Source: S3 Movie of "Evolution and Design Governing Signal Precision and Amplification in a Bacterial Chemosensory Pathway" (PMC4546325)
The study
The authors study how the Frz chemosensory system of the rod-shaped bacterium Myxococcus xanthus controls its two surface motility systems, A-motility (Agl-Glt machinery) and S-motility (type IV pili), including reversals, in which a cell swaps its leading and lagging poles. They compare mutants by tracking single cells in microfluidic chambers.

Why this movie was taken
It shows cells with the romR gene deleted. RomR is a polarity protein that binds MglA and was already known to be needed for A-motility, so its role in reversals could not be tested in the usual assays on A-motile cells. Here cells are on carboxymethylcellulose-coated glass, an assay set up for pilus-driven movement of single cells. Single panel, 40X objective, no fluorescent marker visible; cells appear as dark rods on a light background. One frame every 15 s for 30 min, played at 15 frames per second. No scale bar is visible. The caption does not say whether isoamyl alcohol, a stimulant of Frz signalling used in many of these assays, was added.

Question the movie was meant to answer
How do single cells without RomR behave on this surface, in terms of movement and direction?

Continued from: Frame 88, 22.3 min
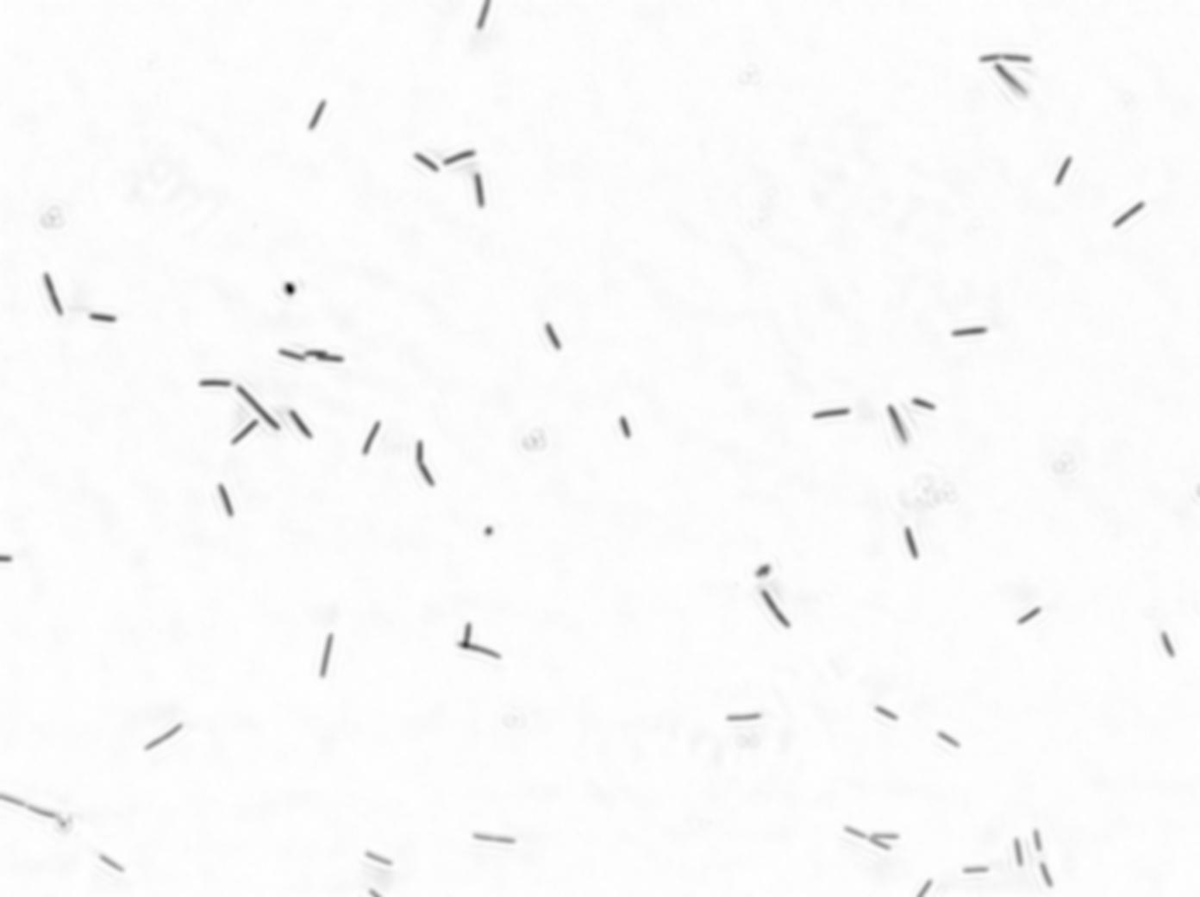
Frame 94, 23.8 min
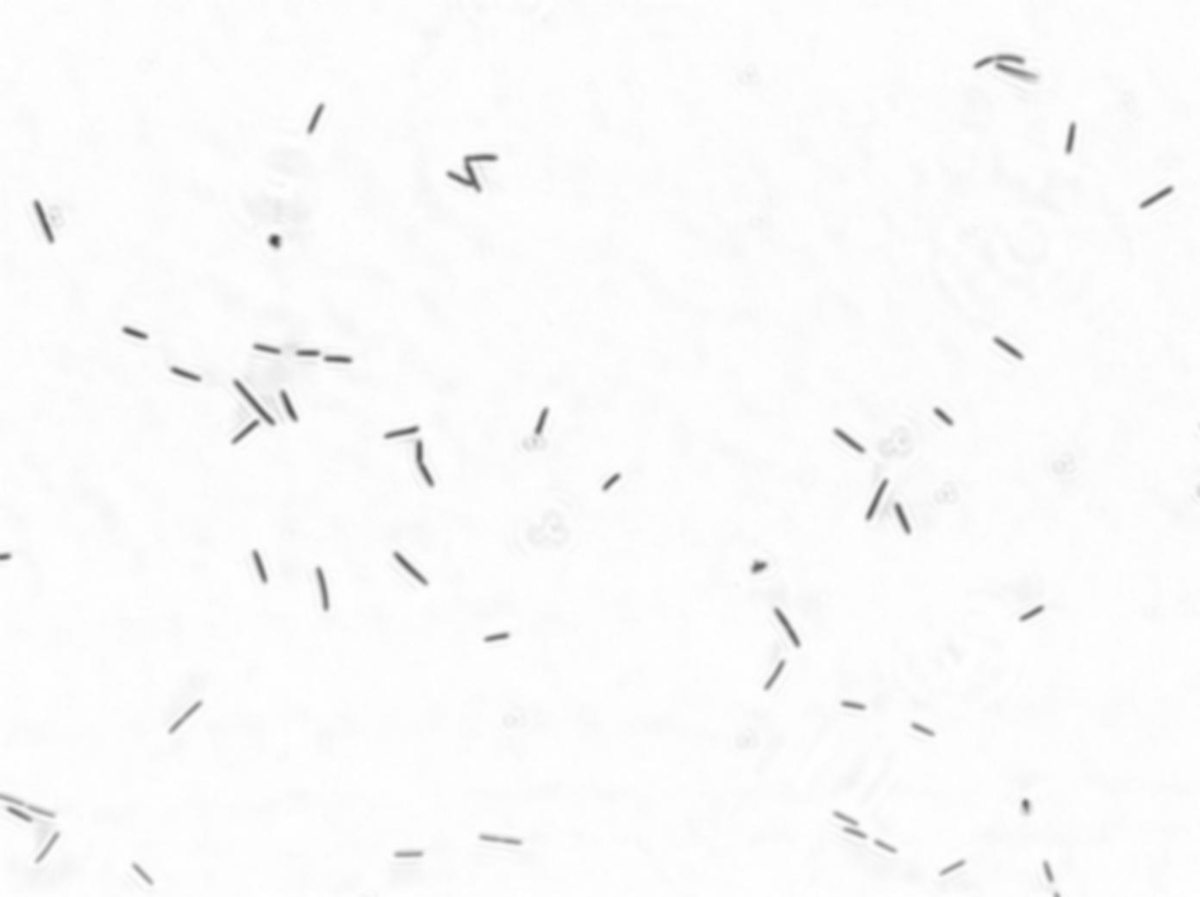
Some cells without RomR may hold the surface by one pole only. In the right half, a short cell lying flat at 22.8 min shrinks to a compact dot by 23.1 min, looks rod-like again at 23.3, then is a dot once more, as if standing on end. In other work, M. xanthus cells in viscous methylcellulose attach by their pili and stand up from the surface without travelling sideways (PMC4731782), so this is probably the same behaviour.

Flat cells still travel by steering. Below the central group, a crossed pair swings parallel within 15 s, then the partners slide apart: the long one speeds up over about two lengths while the short one turns away. Nearby, a short cell descends about two lengths, its axis wobbling, as another climbs past steadily, so flow cannot drive both. Two isolated cells between the groups also curve smoothly as they advance.

The upper group tightens into a zigzag, while the central file loosens. Near the lower edge, a short cell that had run and wobbled forward slides back about half a length after 23.3 min without turning. That is too little to call a reversal, and no other traveller clearly backs out.

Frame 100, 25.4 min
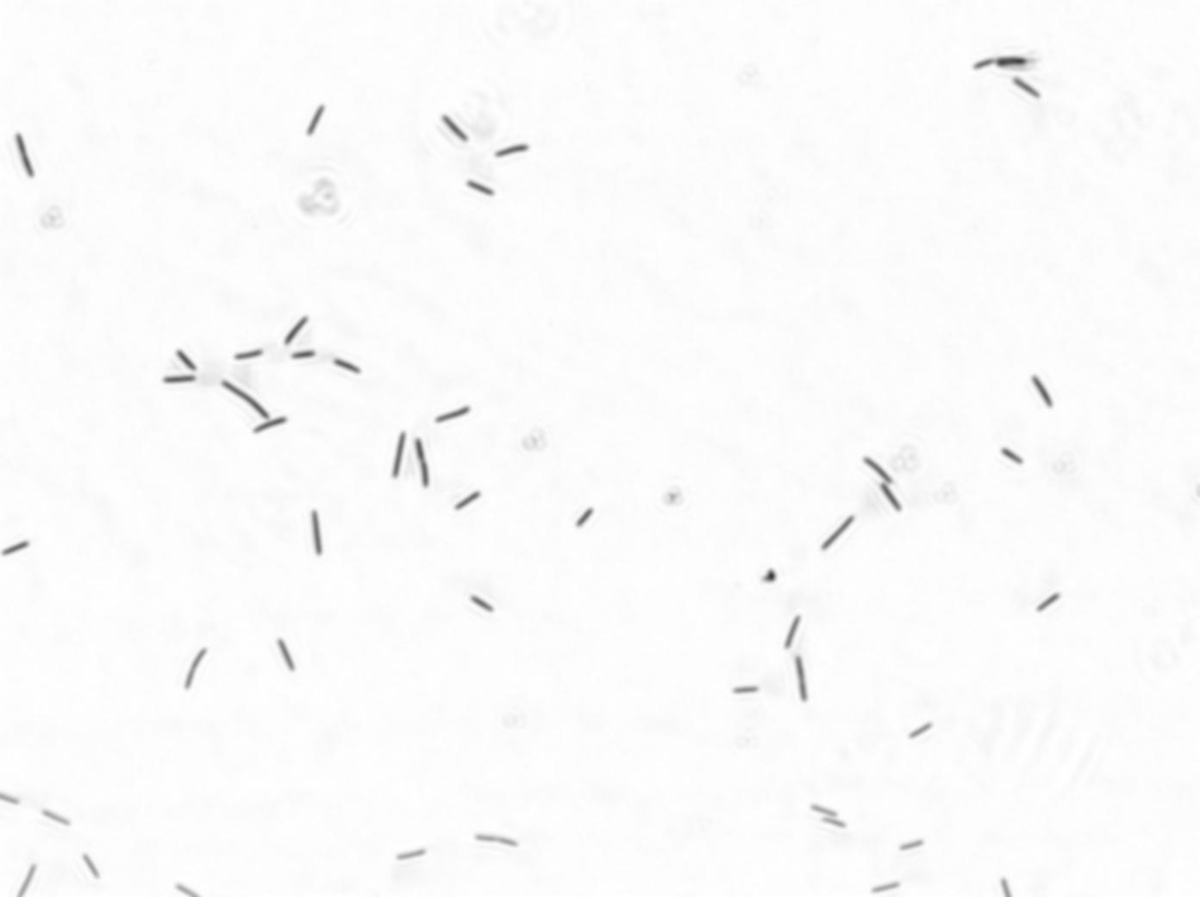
Cells without RomR can lie down from an upright, probably pole-attached state and move off, which supports pole tethering. In the right half, one dot-like cell becomes a flat rod by 24.4 min, then travels about three body lengths in all; another stays compact and almost in place. Not every dot is tethered, however: one above the central group drifts and defocuses from 24.4 min, and another drifts into focus and out again, so these probably float.

Flat cells keep steering past neighbours. A short cell crosses the gap in the central row by 24.9 min, covering about two lengths with a bent course. Below, a longer cell climbs a similar distance, then stops beside another, while two nearby cells part in opposite directions, so flow cannot drive both. In the right half, a crossing pair trades places without either turning back.

The upper zigzag breaks apart as its members leave separately. In the lower right, the short cell disturbed earlier, which had been creeping away from the other cells, halts and swings by about 50° within 30 s, with almost no advance. No traveller yet clearly backs out.

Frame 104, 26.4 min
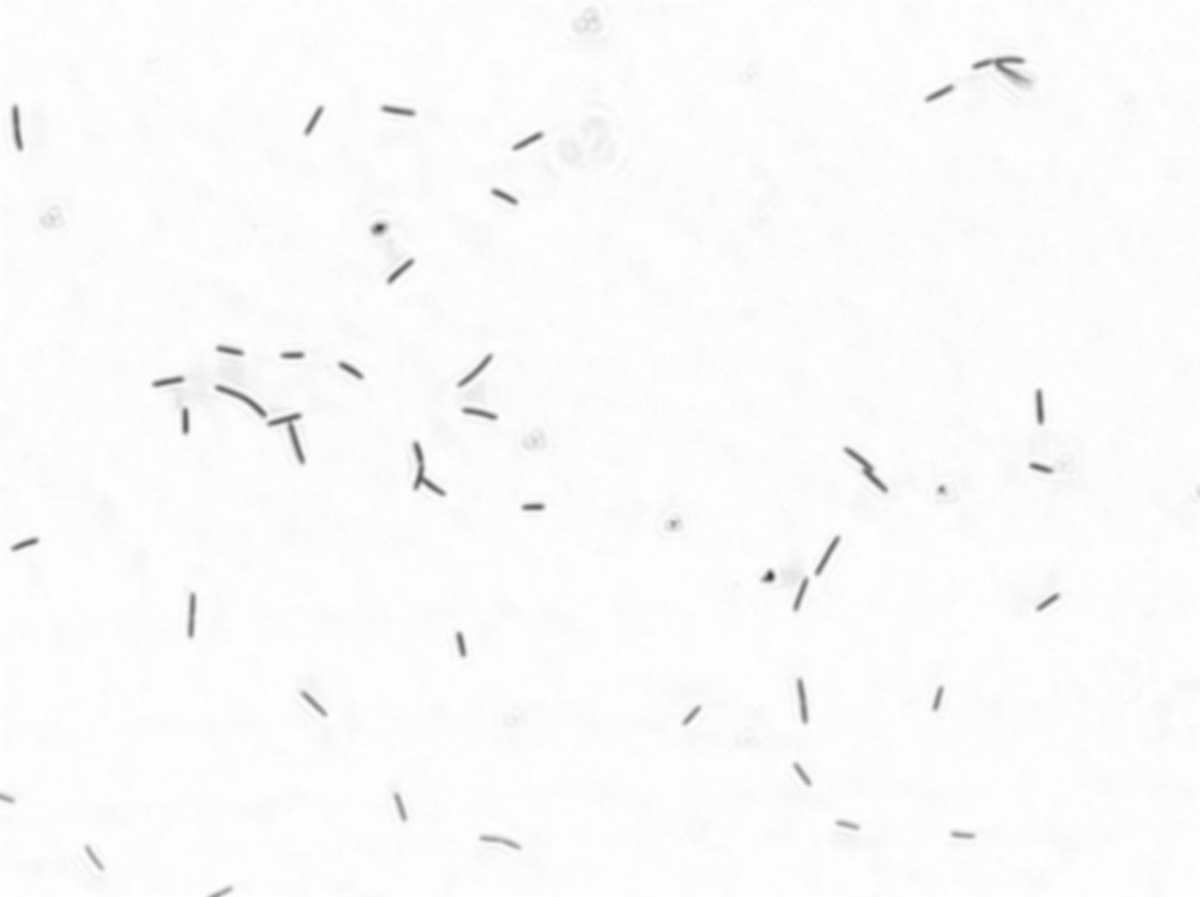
A cell without RomR probably reverses here. The short cell in the lower right that had just halted and swung round now leaves with its former rear end in front, covering about 1.3 body lengths with nothing touching it. The pivot came first, so this is not a plain back-out, but its leading end appears to have changed.

A floating cell is probably landing on one pole. Above the central group, a blurred object sharpens at 25.6 min and becomes a compact dot by 25.9. The dot then shifts just over one body length and looks slightly elongated by 26.4, so it may be tilting down or still drifting unattached. The compact dot in the right half stays in place, as a firm pole tether would predict.

Cells already lying flat mostly steer. One leaves the central row and covers about three lengths, its axis flattening and then steepening. A lone short cell below swings gradually through about 130° while moving roughly two lengths, as expected if off-axis pili turn its pole. In the left file, another crosses its neighbour and curves away. Contacts differ: a climbing long cell stops on touching another by 26.2 min, whereas one member of the steep pair slides past its partner.

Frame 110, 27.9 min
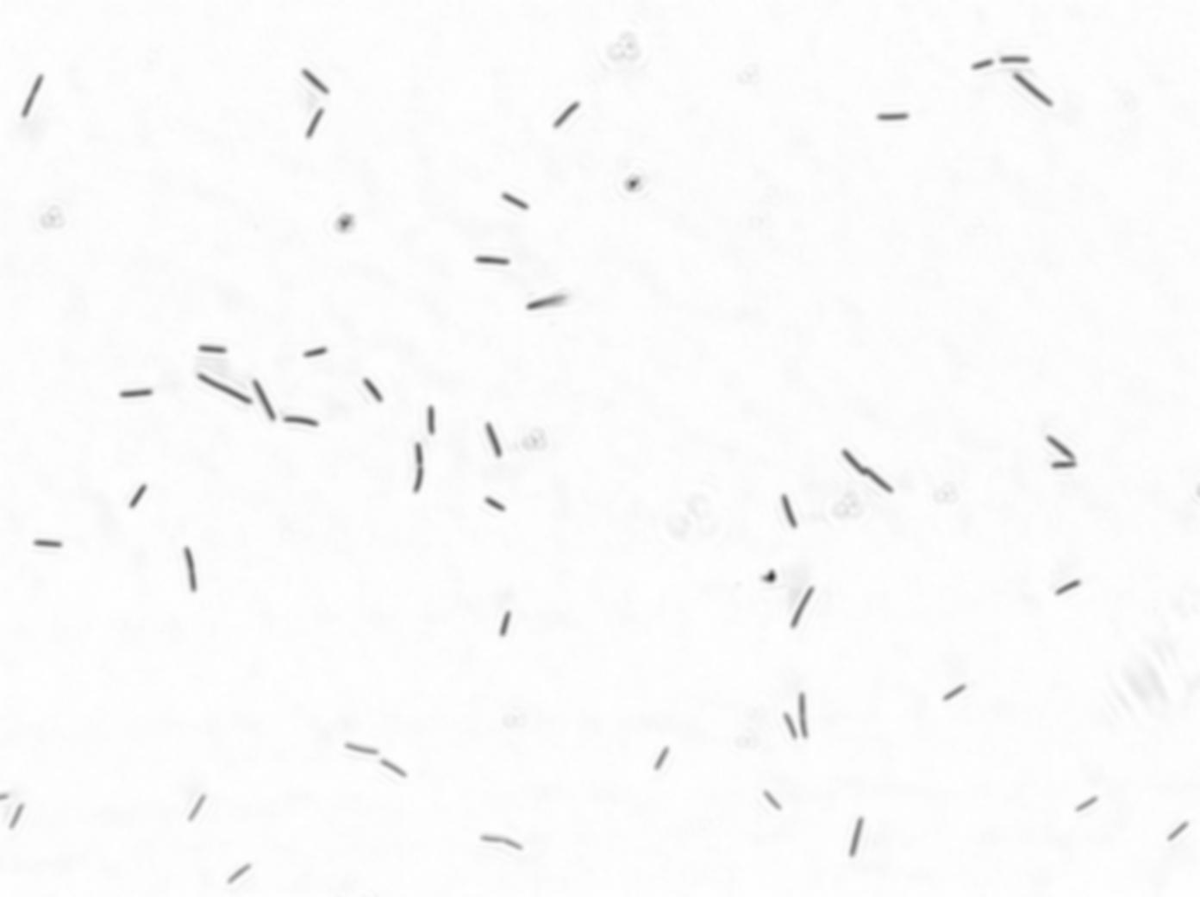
A cell without RomR now backs out along its path. One short cell of the central file, which had been creeping one way, stops at 26.9 min and slides back about 1.1 body lengths by 28 min with its axis within about 20°. It keeps clear of both neighbours, and one of them creeps the opposite way, so neither contact nor simple flow explains it; a pole switch is likely.

Others still meet, slide past and carry on. In the right half, a long and a short cell cross by 27.2 min, then part in opposite directions. A nearby pair overlaps, then lies end to end again; they probably traded places, but backing out cannot be excluded. Another cell in the upper field covers over two lengths, turns against a neighbour by 27.2 min and stays there. A longer cell nearby steers up and around over more than two lengths; its front end blurs by 27.9 min, perhaps lifting off.

In the isolated upper group, a half-raised cell lies flat by 27.4 min and slides away. The waisted, nearly motionless cell beside it shows a clear gap by 27.7 min, so it has probably finished dividing, although a long-touching pair coming apart is also possible. The dot suspected of landing end-on keeps wandering and defocusing, so it probably still floats.

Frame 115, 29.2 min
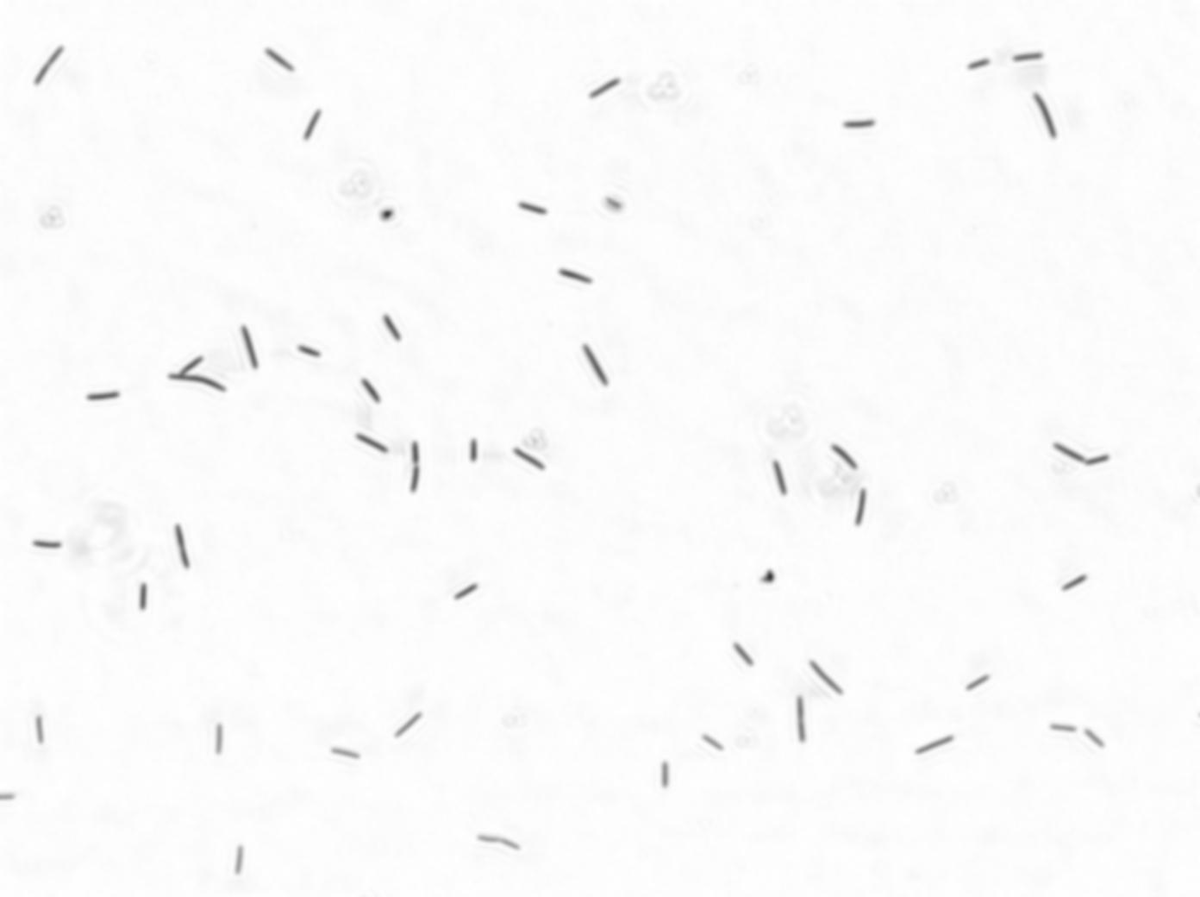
Cells without RomR still redirect themselves mainly by turning with one pole ahead. The longer cell whose front end had blurred lies flat by 28.5 min, bends, then dives steeply, covering about two lengths while its axis swings roughly 80°. That supports a briefly raised pole that probably regained its grip. A lone short cell below turns through about 130° over two lengths, a loop that changes its heading without a pole switch.

Their neighbours take independent courses: one short cell climbs about three lengths past a nearly still one, while another turns away in the opposite direction, so flow cannot drive both. In the right half, a descending cell meets another tip to tip by 28.5 min, then swings aside.

The central-file cell that backed out stops, then moves slowly the other way again with its axis turning, as a second switch back to the first pole would give. Across 29 minutes, pilus-driven travel persists and such events are rare rather than absent. This suggests that RomR is needed for efficient pole switching, although wild-type cells under matched Frz stimulation are needed to test it.

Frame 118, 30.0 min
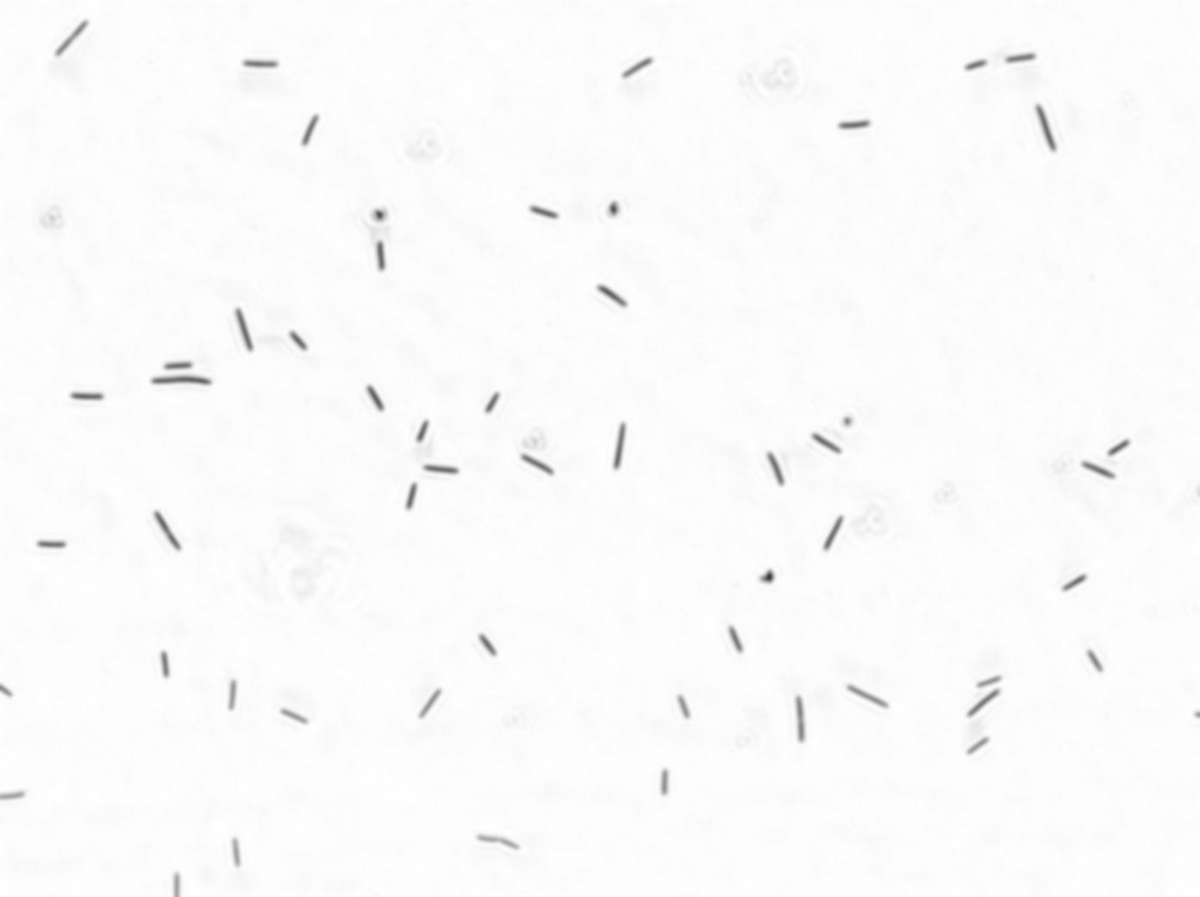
Cells without RomR finish the movie mostly as they behaved throughout: their pili probably keep pulling one pole, and contact does not make them turn back. In the central group, a long, nearly motionless cell splits at its waist by 29.5 min into two short cells, which part in opposite directions. The waist had been visible for most of the movie and deepened, so this is probably the end of cell division. Another cell, arriving as they separate, passes straight through the gap by 29.7 min and advances about two body lengths. A short cell nearby climbs about two lengths, and a longer one descends nearly two, its axis swinging mostly in the last 15 s.

A lone short cell below turns nearly 80° by 29.5 min with little advance, then continues gradually, perhaps after one pilus suddenly let go. In the right half, two touching cells leave by different routes, one joining a loose parallel stack. The compact dot there stays put, again fitting a pole tether.

No traveller clearly reverses in this last minute. If Frz signalling was active, RomR may normally carry it to the polarity switch; rapid double reversals between frames would be missed.

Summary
In *M. xanthus*, MglA-GTP normally sets the leading pole, where type IV pili extend, grip and retract, and Frz signalling triggers the pole swap that reverses the cell. Without RomR, cells still travel along their long axes, most likely by pili, since A-motility is severely impaired. Several cover multiple body lengths by 3.8 min, and neighbours move in opposing directions, which argues against flow. Progress is jerky, and some cells barely move, as expected if pilus activity or grip varies.

Cells change heading mainly by steering. One makes a smooth U-turn by 6.2 min, and another runs six or seven lengths through more than a right angle by 20.8 min, the same pole apparently ahead. Contacts form and break throughout (15.4, 19.0, 22.3, 27.2 min), mostly without turning cells back. The cells begin largely aligned, probably by flow during loading, and by 30.0 min their axes are random and the starting groups have largely dispersed. Floating cells have added to the attached population. Two long, nearly motionless cells probably finish dividing (27.7 and 29.5 min).

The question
Single cells without RomR move on this surface and change direction mainly by turning with one pole ahead (3.8, 6.2, 20.8 and 29.2 min). Reversals look rare, not absent. An isolated cell backs out about two-thirds of a length between 6.2 and 7.7 min, then resumes; a lower-right cell backs up by one length at 17.4-19.0 min after a neighbour passes, and leaves with its former rear end in front by 26.4 min; a central-file cell slides back about 1.1 lengths at 26.9-28 min. Automated tracking flags only about 0.01 back-outs of at least 0.6 length per cell-minute here, some of them tracking errors. The same tracking gives about 0.25 in the study's wild-type movie and 0.28 in its *aglQ* movie, at roughly similar speeds (0.6 against 0.7-0.8 lengths per minute). Those two were made with isoamyl alcohol; whether it was present here is unknown. A strong role for RomR in Frz-driven switching is thus supported, not proven: there is no pole marker, and double reversals within 15 s would be missed. Other work found that cells lacking both RomR and MglB hyper-reverse (PMC3441718), so RomR is not indispensable for reversing.

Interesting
First, some compact dots stay in place: one from about 12 to 30 min, and another that alternates between dot and rod near 23 min, then lies down and travels. Standing on one pole by pili is known in this species (PMC4731782) and could explain this, which would mean RomR is not needed for it. I am moderately sure for the second; the first was never seen as a rod, and other dots float. Compare a *pilA romR* double mutant and refocus through the dots.

Second, two cells at opposite sides of the lower field creep lengthwise by only about one body length between 0.0 and 16.4 min, in opposite directions. This could be weak pilus activity or the residual A-type movement known in *romR* mutants (PMC3420945). Confidence in the cause is low. Track them with labelled pili, with and without *pilA*.

Third, the few back-outs seem short-lived: in two cells the first pole soon pulls again. This could mean that a switch without RomR is unstable, or only that grip slips. It is a guess from very few cells. Follow a polar MglA or pilus marker in *romR* cells, with and without isoamyl alcohol.

